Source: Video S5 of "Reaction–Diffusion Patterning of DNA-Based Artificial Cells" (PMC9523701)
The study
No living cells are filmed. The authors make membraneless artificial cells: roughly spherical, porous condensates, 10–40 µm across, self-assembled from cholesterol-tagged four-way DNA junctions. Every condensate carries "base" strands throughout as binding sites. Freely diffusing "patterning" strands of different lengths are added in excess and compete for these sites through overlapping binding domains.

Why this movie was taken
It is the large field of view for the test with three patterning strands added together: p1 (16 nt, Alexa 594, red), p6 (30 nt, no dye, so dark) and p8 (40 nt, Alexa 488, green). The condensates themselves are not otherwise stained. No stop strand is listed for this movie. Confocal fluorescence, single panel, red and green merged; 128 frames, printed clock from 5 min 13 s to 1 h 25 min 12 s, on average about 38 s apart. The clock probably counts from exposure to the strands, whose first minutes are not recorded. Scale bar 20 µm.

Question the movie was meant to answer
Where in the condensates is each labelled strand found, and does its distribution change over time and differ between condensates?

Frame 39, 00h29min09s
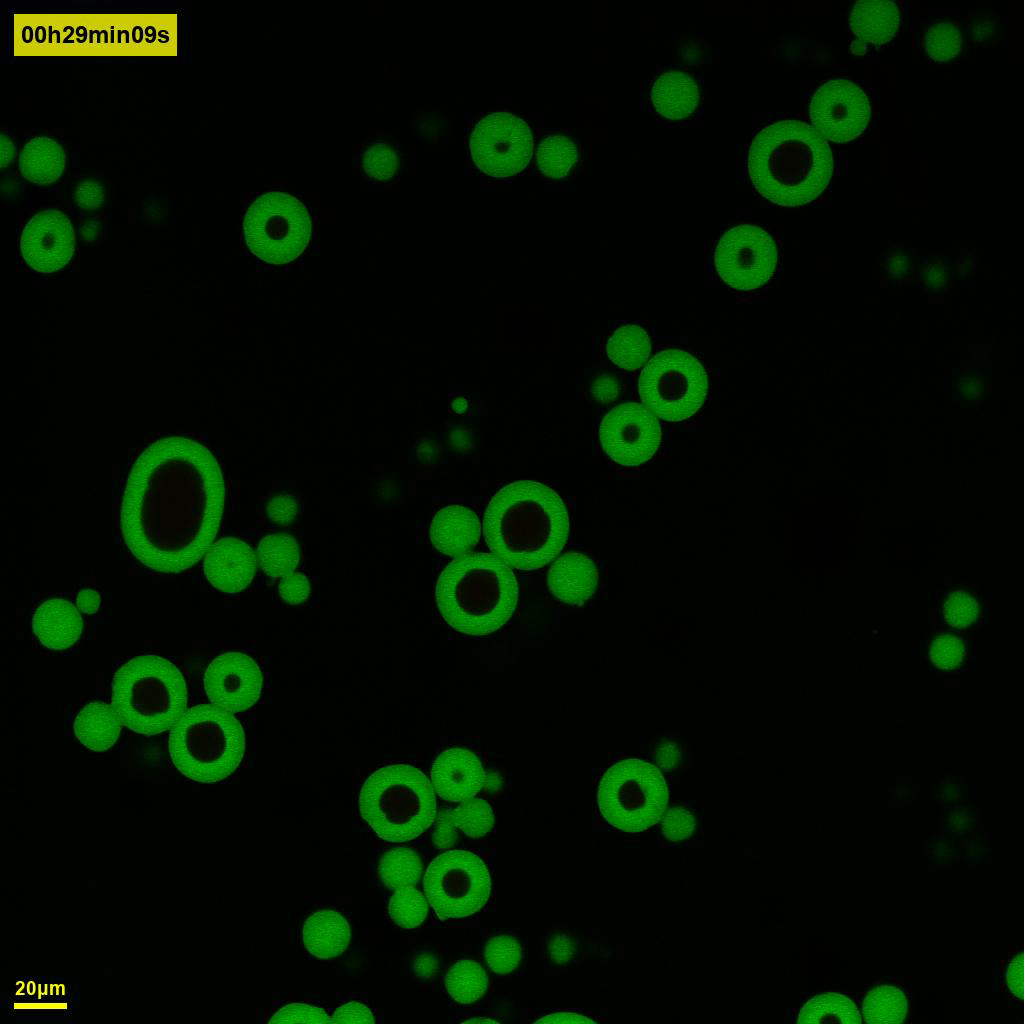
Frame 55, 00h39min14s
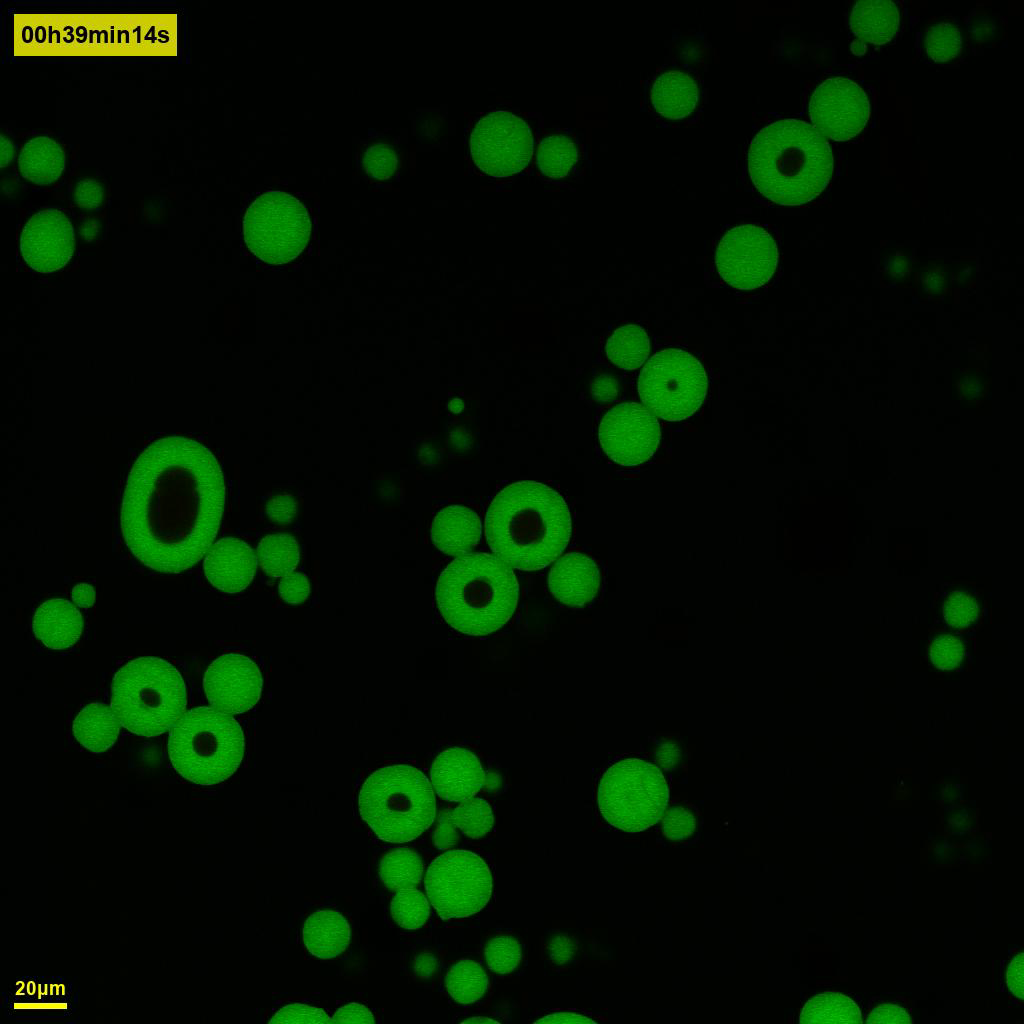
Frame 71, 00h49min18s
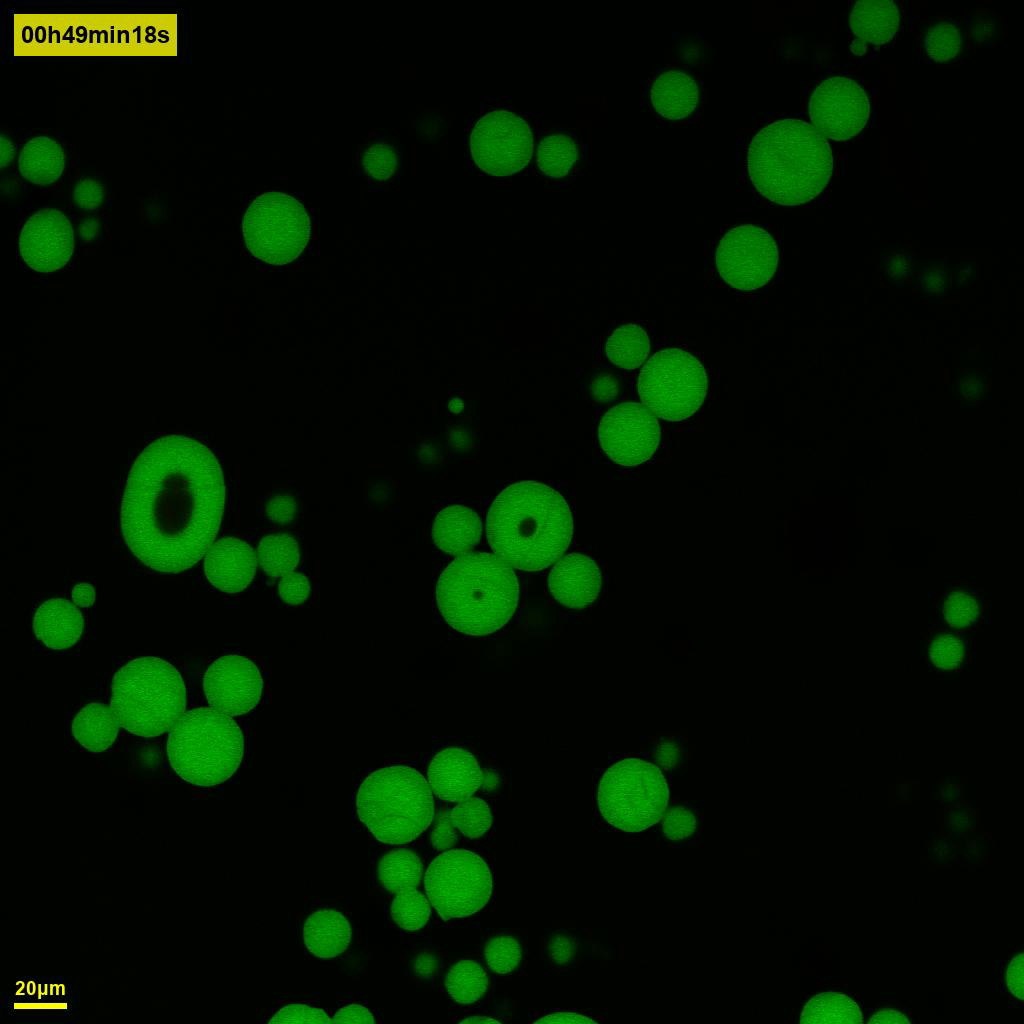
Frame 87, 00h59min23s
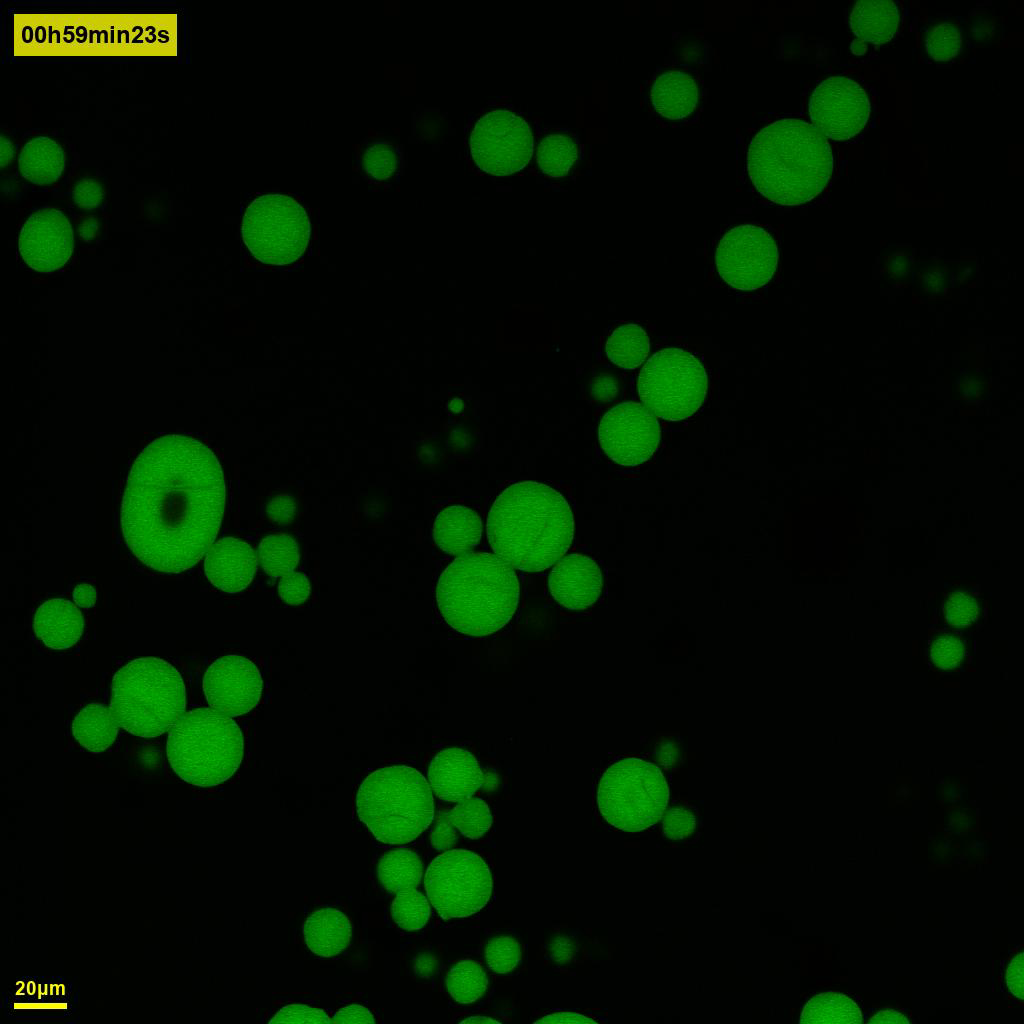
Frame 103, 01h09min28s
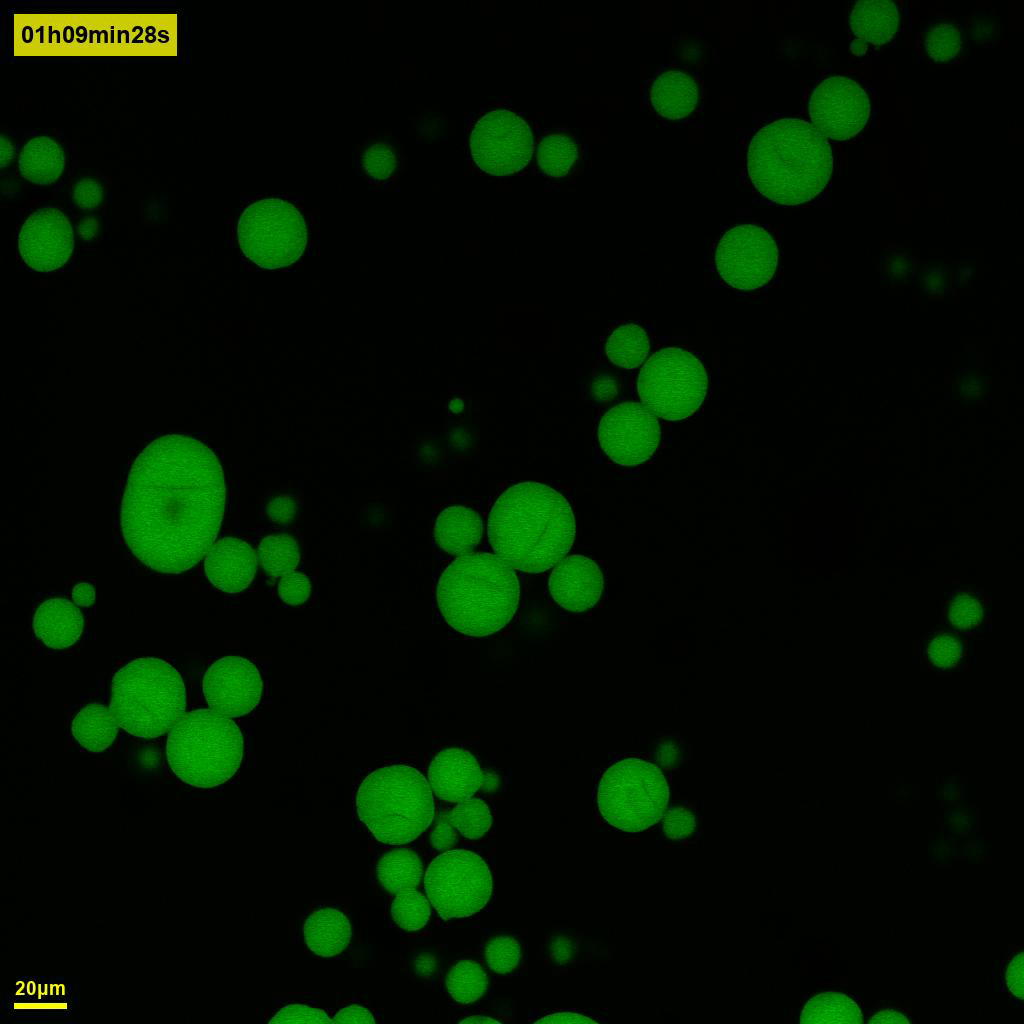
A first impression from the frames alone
P8 advances faster along internal seams and cuts the dark core into pieces. Frames: p8 notches the oval core, forms a thin bridge across it at about 51 min exactly on the later dark line, and isolates a patch that then fades. In the dented condensate a small dark piece separates from the core at about 35 min, where a line from the outline's dent is later seen. Inference: narrow low-density planes let p8 bypass the mesh, so one condensate can transiently hold several p8-poor compartments. Such planes could be used to steer patterns. The line stays dark while both sides fill, as expected for a gap with few binding sites.

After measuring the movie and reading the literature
Hidden seams let DNA slip in early
In two DNA-based artificial cells in one movie the longest DNA strand crossed the still-unfilled centre first along a thin internal seam and cut it in two, and five other cells with seams showed a weaker early filling along them.

What cannot be settled comes first. This movie has one optical plane and no tracer or bleaching recovery, so faster movement on a seam is inferred. None of the five other movies opened shows the effect.

The artificial cells are porous DNA condensates. The paper describes strands entering as smooth inward fronts and models perfect spheres with evenly spread sites. The first reader saw the green 40-base strand p8 cut the unfilled core of two condensates along lines that later appear dark. The pixels confirm it in those two.

In the giant oval, a notch at one fixed height deepens from 2-3 px at frames 20-39 to 6 px at frame 75. From about 50 min a thin green bridge crosses the core there. It reaches 30 counts above its sides at 56 min, equals them at 64 min and ends 17 below. In the dented condensate a smaller piece separates at 35-37 min, along its later line or one row away.

Seven large condensates end with a line. In 7 of 7, p8 half-filling on the line is earlier than at every rotated or shifted placement of the same shape. This wider claim is weaker. The lead is positive in itself only in the oval. Pixels were scaled to their own final value, which favours darker lines, and I did not repeat it with a fixed threshold. An earlier, cruder test showed no early filling on the darkest pixels in five of the seven.

S6, an unseamed condensate, fills as a round core. S3 and S7 show no such lines, apart from a crack in S3 that opens after filling. S9 is arrested too early to test it.

The best reading is that planar defects, perhaps fusion boundaries, grain boundaries or cracks, carry p8 ahead of the mesh. The contrast reversal in the two split condensates fits a plane with fast access but fewer sites. It corrects the reader: the line is bright first and dark later.

The red core, eroded earlier by the dark 30-base strand, is almost smooth at the seam over most of its shrinkage. That could mean size selectivity or a seam opening with time. However, frame 11 shows a red notch of 1.5 px, and only the oval was tested, so I rate this low.

I found no mention of seams in the text read or in Figures 2 and S1; Figures S3-S7 were not opened. Fast diffusion along boundaries in solids is well known, so this is a new case of a known kind.

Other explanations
1) Irregular core surface cut by the optical plane, or fronts meeting at the neck of a fused pair (0.1 for the two that split): gives two lobes, but hardly a thin line brighter than both sides that sits on the later dark line. The S9 peanuts show p8 following the outline without a bridge, but were arrested early. 2) The seam is a crack that opens as p8 loads the mesh (0.3, as a version of the best explanation): S3 has a crack opening from frame 45, after filling ended near frame 30; but the oval's green notch is already there by frames 20-25. 3) Scaling bias: a line with a 5-6% lower final value reaches its own half-max early; not corrected, and it could account for part of the smaller leads in the five that did not measurably split; it cannot make raw counts 30 (oval) or about 16 (dented) above the sides. 4) Drift, scan lines, compression, saturation, splice (under 0.03): lines lie at many angles, stacks were registered (shifts up to 5.8 px), seam counts stay below about 150, frame differences are steady.

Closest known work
PMC9523701 (source paper) is the only paper opened. Same: p8 entering these condensates as an inward front, filmed in this movie. Differs: the paper treats the front as radial and the sites as uniform; what is left as new is an internal seam along which p8 leads and splits the core. Seen only as search listings, not opened: PMC10275875 (vacuoles in liquid DNA nanostar droplets), PMC10907372 (control of DNA condensation), PMC5448909 (guest diffusion in FAU/EMT zeolite intergrowths, nearest material analogue), PMC8251824 (pore formation in a zeolite crystal). Short-circuit diffusion along grain boundaries and cracks in solids is established general knowledge, not checked in a paper here. Four searches found no case in DNA condensates.

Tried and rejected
Correlating the whole final-line map with local arrival lead: confounded by the radial trend (controls without a line give -0.38 to -0.70), replaced by rotation nulls. Core counting for the oval merged the neighbour into the outline, so its outline area and solidity from a check are not used. Colour blur as the sole reason for the smooth red core: simulated and probably not enough, but not excluded for weak notches. Seams in S3 and S7: none like these found, only a late crack in S3.

